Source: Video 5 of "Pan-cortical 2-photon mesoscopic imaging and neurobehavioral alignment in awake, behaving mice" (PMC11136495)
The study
The authors develop headposts, cranial windows and methods for imaging large areas of mouse cortex, and align the images to a standard atlas of cortical areas so that imaged neurons can be assigned to areas.

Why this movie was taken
It is the sound part of mapping sensory areas in the side mount preparation (right hemisphere plus a thin strip of the left), under 1.5–3% isoflurane. Excitatory neurons express the calcium sensor GCaMP6s, imaged by one-photon widefield. Top left: fluorescence change (dF/F; blue low, red high), first a single trial at 0.25x speed, then a mean of 27 trials (10 s between stimulus onsets). A, P, L, R = anterior, posterior, left, right; ml = midline; dashed circle = measured region, labelled A1 (primary auditory cortex). Top right: a mouse from a different session given the same stimulus, above a sonogram of the left-side tone cloud (~70 dB; green lines are tones). Bottom: mean dF/F in the circle for one trial, 0–1 s; dashed line at 0.5 s = sound onset. No scale bar is visible.

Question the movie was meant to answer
Does cortical fluorescence change when the sound is played, and if so where and when?

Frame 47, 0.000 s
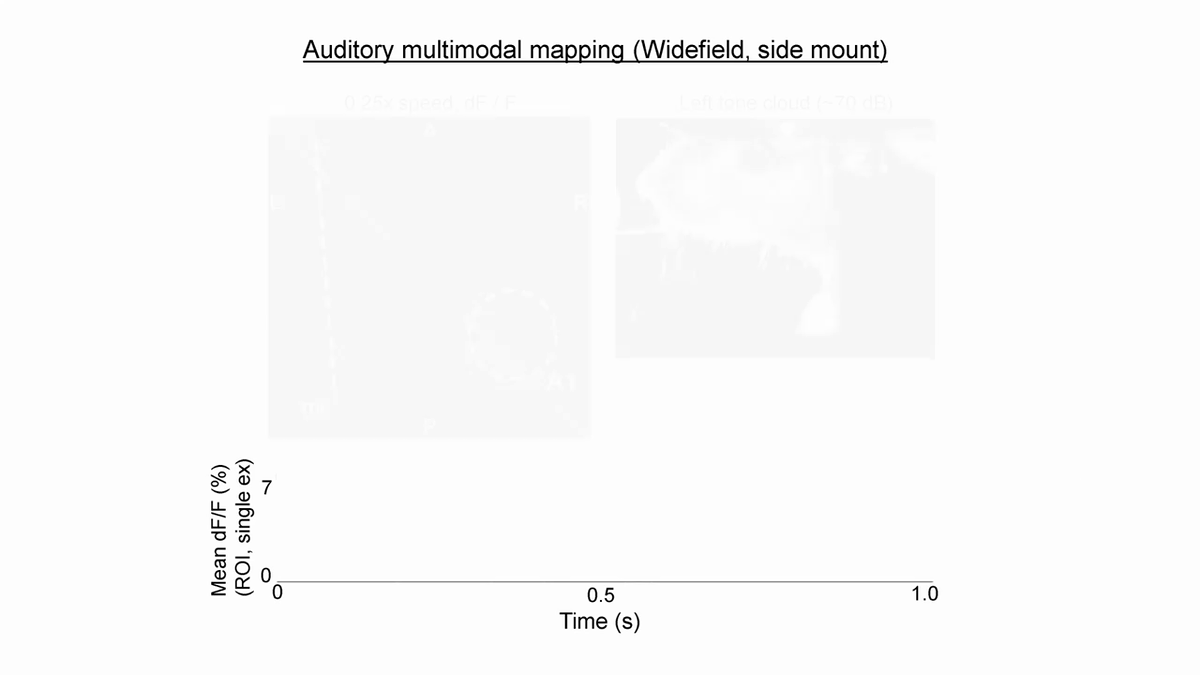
The system is the auditory pathway of an isoflurane-anaesthetised mouse, viewed at its cortical end. Sound normally excites cochlear hair cells, and the signal climbs through the brainstem and inferior colliculus to the auditory thalamus, whose axons drive excitatory neurons in primary auditory cortex (A1). Much of this path crosses the midline, so a left-side tone cloud should strongly engage the right hemisphere exposed here, and a cloud of several tones should recruit several frequency-tuned patches of A1 together.

When these neurons fire, calcium enters and GCaMP6s brightens. In other work, mouse A1 spikes within tens of milliseconds of a sound, but GCaMP6s takes roughly a hundred or more to peak and longer to decay, so the signal will lag and outlast the spiking. Widefield light pools cell bodies, dendrites and axons, mostly superficial, and can include blood-flow effects. The stated 1.5–3% isoflurane is not a light dose: above about 1.5%, sensory bursts can spread across area borders in mouse cortex (PMC3504086), so both weakened and unusually widespread responses are possible.

The experiment asks whether sound raises fluorescence selectively in the circled region, in far lateral, posterior cortex. The cortex's state cannot be read yet: the panels are still fading in, and the trace is empty. This blankness is not evidence of silent neurons; the baseline before sound onset must come from later frames.

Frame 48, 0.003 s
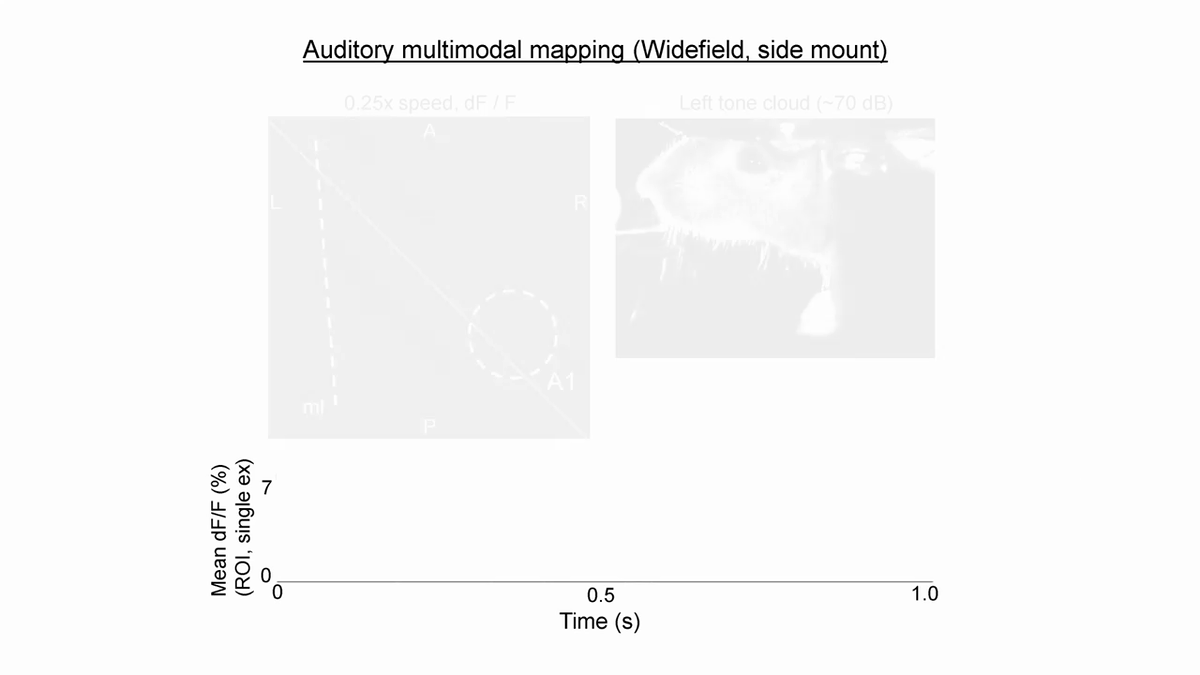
The auditory cortex shows no readable change over this interval. The display is still fading in and the circle's trace has no points, so neither resting nor evoked GCaMP6s fluorescence can be judged. The trial clock has not started and the tone cloud comes at 0.5 s on that clock, so the excitatory neurons should be in their pre-stimulus state, probably with some spontaneous firing under isoflurane. The few milliseconds between frames are playback time during the fade, not elapsed time in the cortex, so they say nothing about how fast calcium could change.

The straight diagonal line now crossing the field and the A1 circle is almost certainly part of the graphic, not a wave of activity, since it cuts directly across cortical areas without following any of their boundaries. The mouse now emerging alongside comes from another session, so its behaviour cannot tell us the arousal state of the anaesthetised animal whose cortex is imaged.

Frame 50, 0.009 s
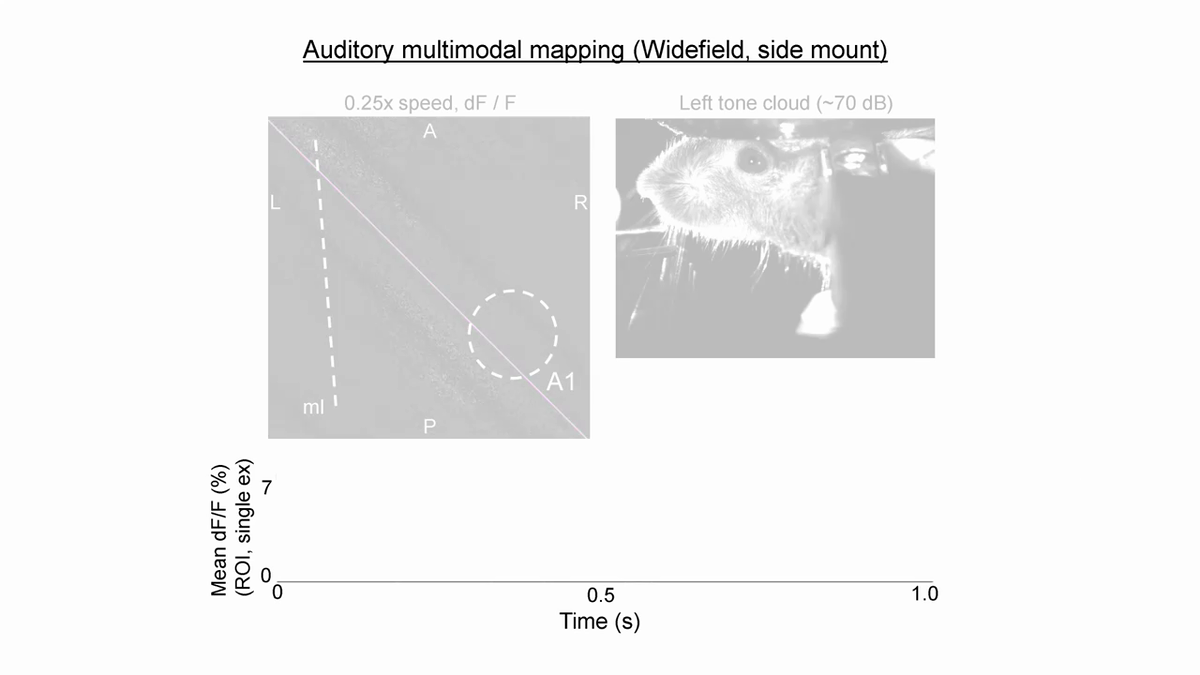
The auditory cortex still gives no readable sign of activity: the A1 circle is uniform apart from the line crossing it, and its trace has no points. The mottled bands now emerging run parallel to that diagonal and cross from near the midline toward posterior cortex without respecting areas, so they are most likely a rendering fault, not a travelling wave of GCaMP6s signal. The picture is only fading in, so no cortical time has passed in which a wave could have moved.

Before the tone cloud, A1 neurons are probably receiving only ongoing thalamic and cortical input, which under isoflurane often comes in slow, synchronised bursts. That matters for the coming test, because a spontaneous burst could raise dF/F in one trial without any sound. A response tied to the sound should follow the 0.5 s onset and survive averaging over 27 trials.

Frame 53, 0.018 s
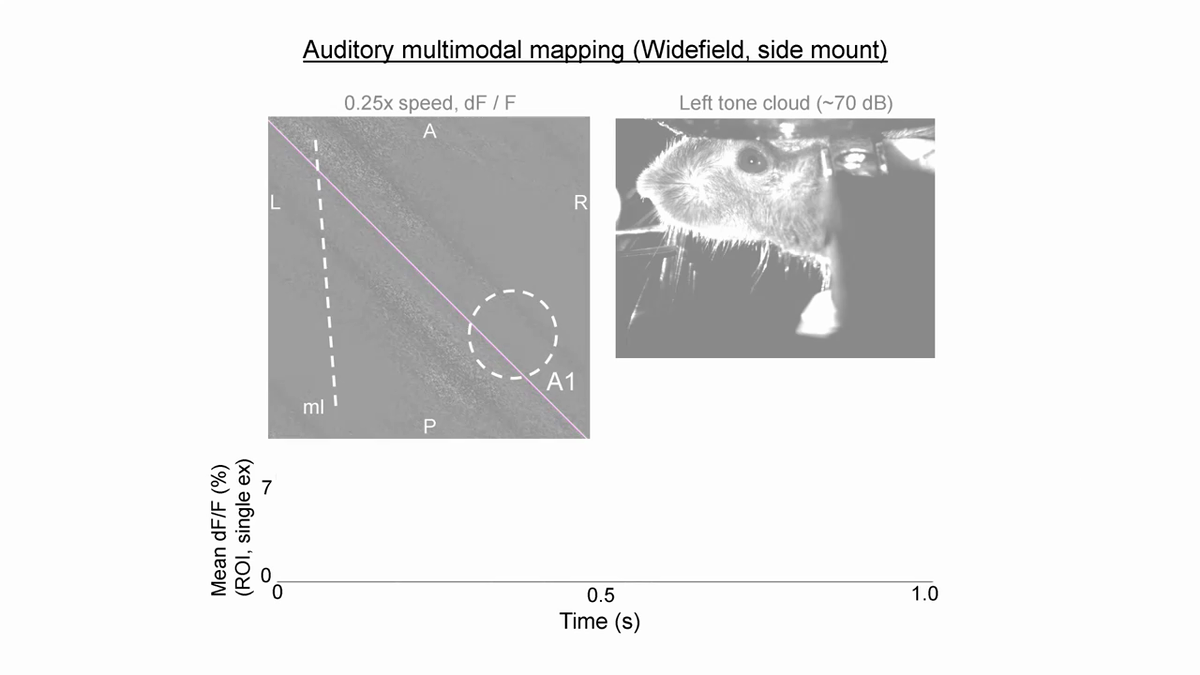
The auditory cortex again shows no readable response. The mottled bands gain contrast but stay in place, and the mouse panel and the lettering darken in step with them. A mouse from another session cannot share a calcium signal with this cortex, so the common change comes from the display fading in. That strengthens the earlier reading that the bands are not activity. A real wave of depolarisation would be expected to shift its front across the tissue, and a local burst to brighten one area relative to its neighbours; neither happens, and the A1 circle does not stand out.

With the circle's trace still empty and the other mouse motionless, the picture behaves like one held image becoming more opaque. Resting activity in A1 therefore remains unmeasured.

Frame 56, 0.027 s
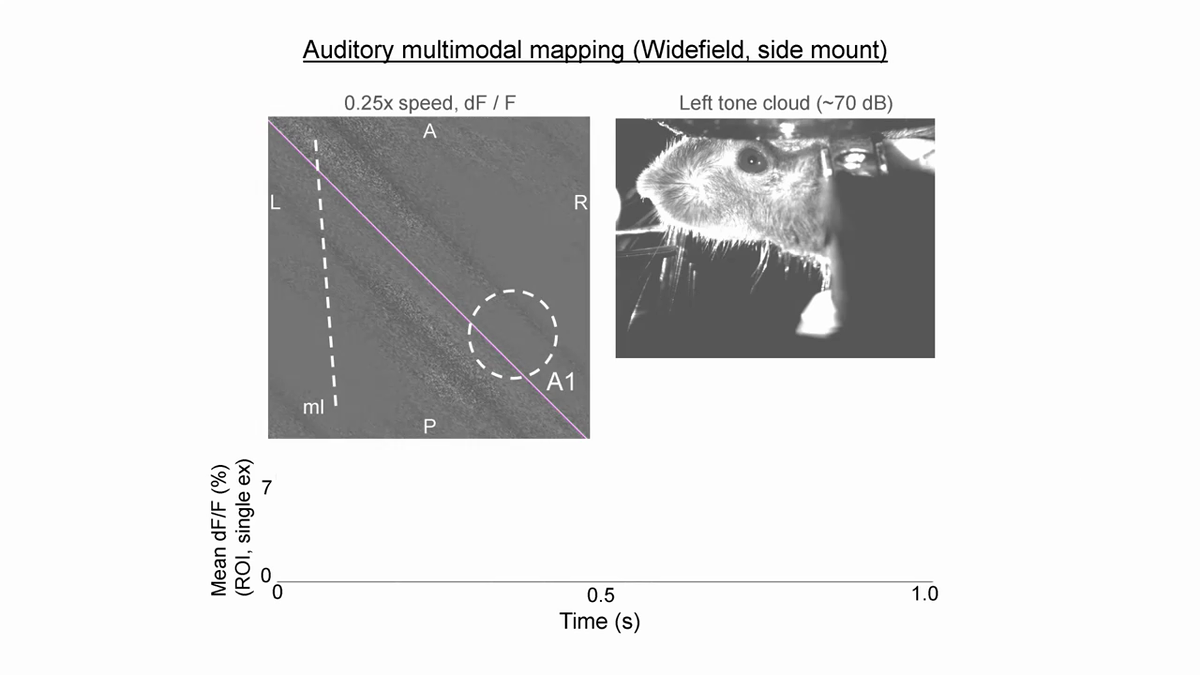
The auditory cortex shows no readable change: the bands keep their positions while the cortical and mouse panels darken together, and the A1 trace is still empty. This is continued fade-in of a held image, so neither quiet nor active A1 neurons can be inferred.

The panel is labelled dF/F, so its speckle probably does come from this cortex, but the regular slant of the bands, parallel to the line, indicates that each row of the picture has been shifted a little further than the one above. A bright patch here therefore cannot be assigned to a cortical area, even if the light came from real tissue; the bands would be upright, as fixed noise in a camera image often is, once the shift is undone. A useful baseline needs an anatomically intact map with a running trace, so that the sound response can be separated from the ongoing activity probably present under isoflurane.

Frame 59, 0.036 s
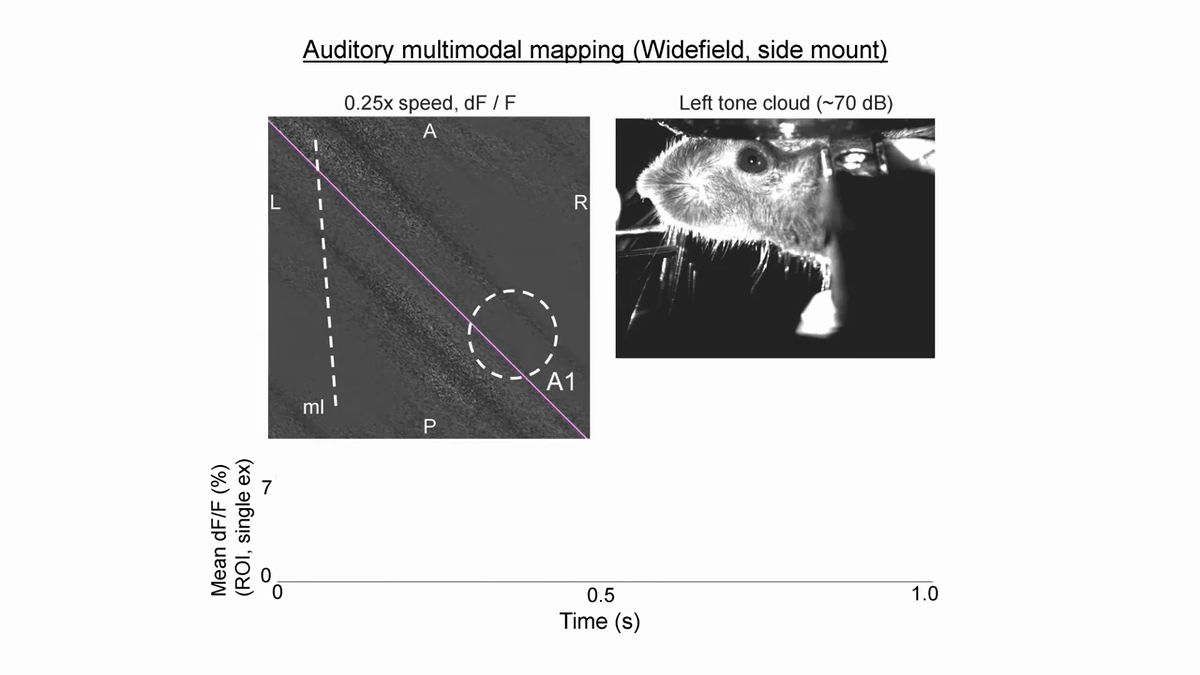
The auditory cortex shows no readable change. The cortical panel darkens in step with the mouse panel and the bands stay fixed, so this is still fade-in, and A1 does not separate from its surroundings. The circle's trace is empty and no tones are drawn beneath the mouse, so nothing here can be tied to a sound-driven volley from the thalamus.

One caution refines the earlier hope of reading resting activity from the baseline. dF/F reports GCaMP6s fluorescence relative to a reference period, so a trace near zero before the sound would mean only that calcium was steady around that reference, not that A1 neurons were silent. Steady firing would be largely divided out, while synchronous bursts, probable under isoflurane, could still appear as bumps. The sound's effect must therefore be judged as a rise above those fluctuations.

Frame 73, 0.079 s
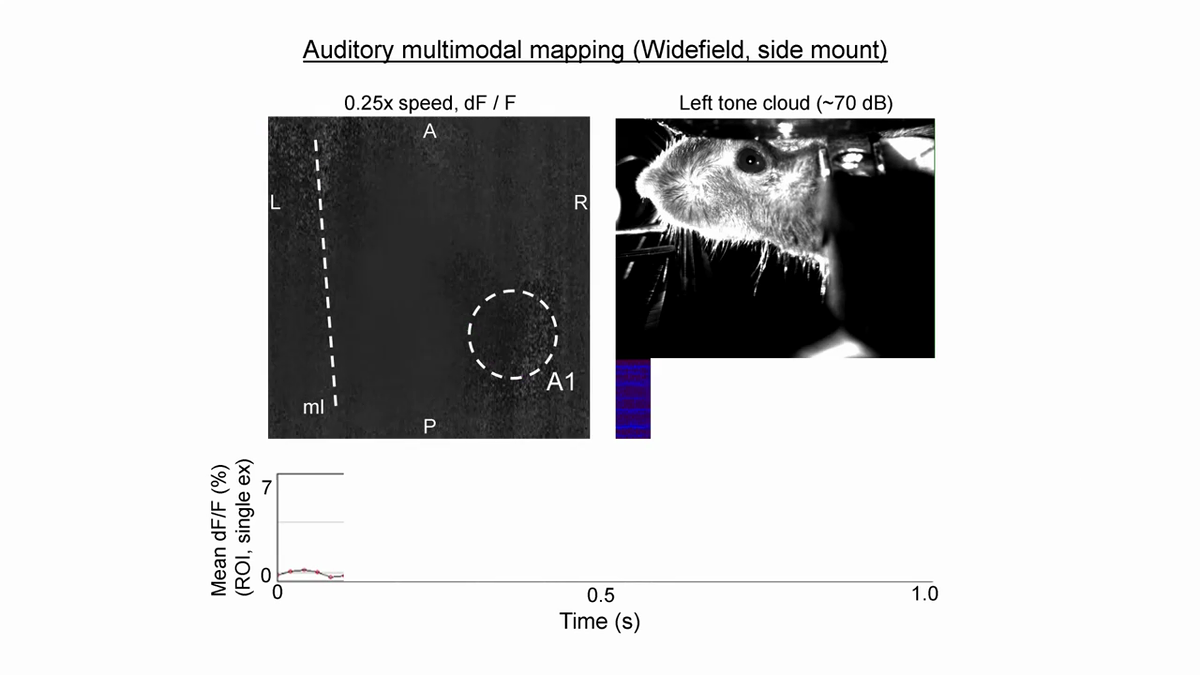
A1 is in its pre-sound state, and its baseline can now be read: mean dF/F in the circle rises slightly and falls back within the first 0.1 s of the trial, a ripple of only about ±0.3% on an axis reaching 7%. The sonogram shows no tones yet, so this ripple cannot be evoked.

The ripple is not confined to A1. Tissue just anteromedial to A1 brightens faintly with the circle at about 0.05 s, and it darkens together with the circle and the anterior midline by 0.1 s. Such a joint, brief rise and fall suggests something shared by the whole field, such as a pulse of blood or a small movement, more than firing in auditory cortex; a weak synchronous cortical event under isoflurane is possible. Speckle near the midline and around A1 flickers between frames, as noise would, probably where less light is collected. The diagonal line and slanted bands vanished together once the trial began, confirming that they were a display fault.

The other mouse draws a forepaw away before any sound, so that movement is spontaneous and unrelated to this trace.

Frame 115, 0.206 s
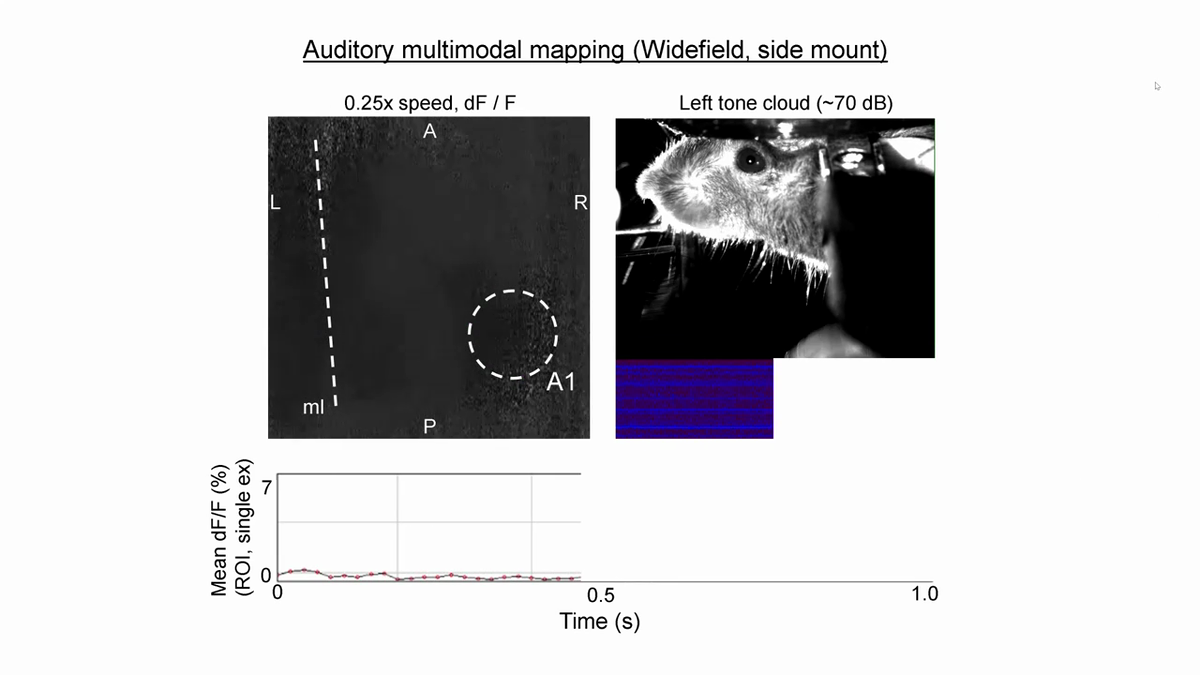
A1 stays near its resting fluorescence almost to sound onset. By about 0.47 s on the trial clock, the circle's mean dF/F has stayed within about 0.5% of zero, drifting slightly down, with no tones on the sonogram. No large spontaneous burst, as isoflurane can produce, falls within this half second, so a steep rise after 0.5 s would stand out clearly.

The small ripples recur about every 0.11 s and fade within tens of milliseconds. They appear almost in step in A1, the tissue anteromedial to it, the anterior midline and posteromedial cortex, but hardly in dim anterolateral cortex. GCaMP6s usually decays over several hundred milliseconds, and a shared rhythm is not what local auditory firing would give. The spacing corresponds to about 530 beats per minute, close to mouse heart rate under isoflurane (median 466 in PMC11004241), so pulsing blood volume or pulse-driven movement is the most likely cause, although no pulse was recorded. Any later wobble of this period on a sound response should be read the same way.

The other mouse's forepaw repeatedly leaves and returns, probably stepping or shifting, so the earlier withdrawal was part of ongoing movement before any sound.

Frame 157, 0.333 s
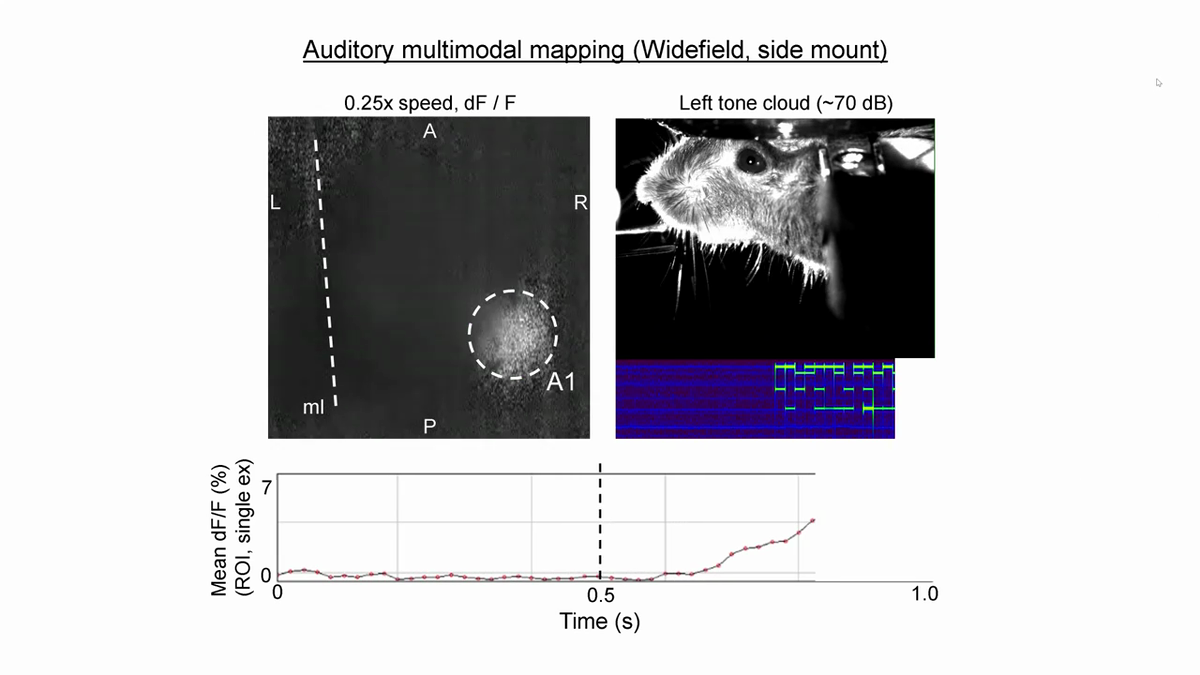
Excitatory neurons in A1 are now responding to the tone cloud. The circle's dF/F stays flat for nearly 0.1 s after sound onset, edges up near 0.6 s, then climbs from about 0.65 s to roughly 4% by 0.83 s, far above the earlier ripples. Spiking probably began within tens of milliseconds, as in other mouse work; the extra delay fits the slow build-up of GCaMP6s fluorescence.

The signal grows in place, filling most of the circle with only a weak halo beyond, while the rest of the exposed cortex stays near baseline. This favours local auditory thalamic drive over a widespread isoflurane burst, though one trial cannot exclude a coincidental local one. Increased blood volume usually comes later and absorbs light, so it is unlikely to cause this rise.

The climb slows around 0.72–0.79 s, then steepens. The same 0.11 s ripple seen before the sound is still present in the quiet tissue anteromedial to A1, and it falls during the slowing and rises again with the steepening. Most of the shoulder is therefore probably the pulse riding on a smoother climb, and it should not be read as separate waves of neurons recruited by successive tones.

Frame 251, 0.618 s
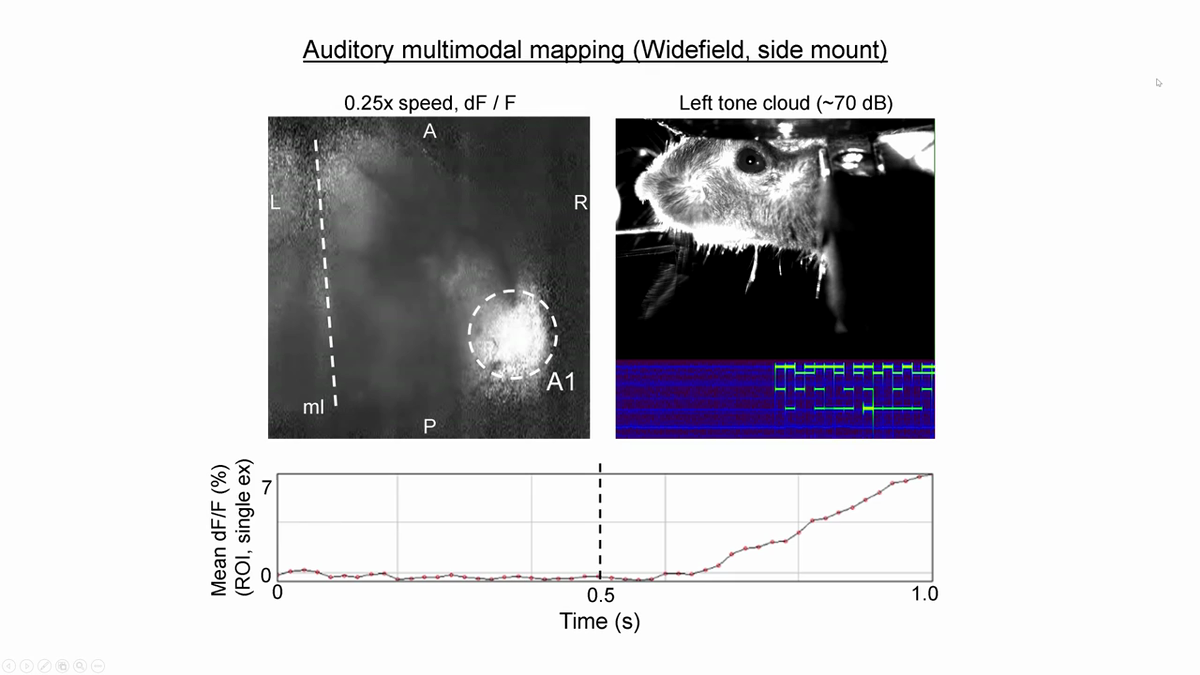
A1's response keeps building while weaker activity appears elsewhere in the cortex. The circle's dF/F climbs from about 4% at 0.83 s on the trial clock to between 7.5 and 8% at 1.0 s, still rising as tones continue. The climb eases after about 0.94 s, perhaps because firing adapts or GCaMP6s nears a balance between calcium entry and removal, but the regular 0.11 s ripple could also produce so brief an easing; no decay has been seen.

From about 0.85–0.9 s, signal rises in several places outside A1: anteromedial to it, along the anterior midline on both sides, and more diffusely across posteromedial cortex of both hemispheres. By the end, the anteromedial and anterior midline tissue has risen by roughly 2–4% and the posteromedial tissue by 1–1.5%, while anterolateral cortex stays flat. Scattered A1 light alone would not form separate foci that appear later on both sides of the midline. Corticocortical or higher-order thalamic input could recruit them, or the sound may have triggered a broader isoflurane burst; a coincidental one remains possible. The anteromedial and anterior midline foci lie roughly where whisker touch drives activity in this mouse's whisker-mapping session, so they are probably somatosensory and motor cortex.

The trial ends at 1.0 s and the map then holds still, so this is not sustained activity.

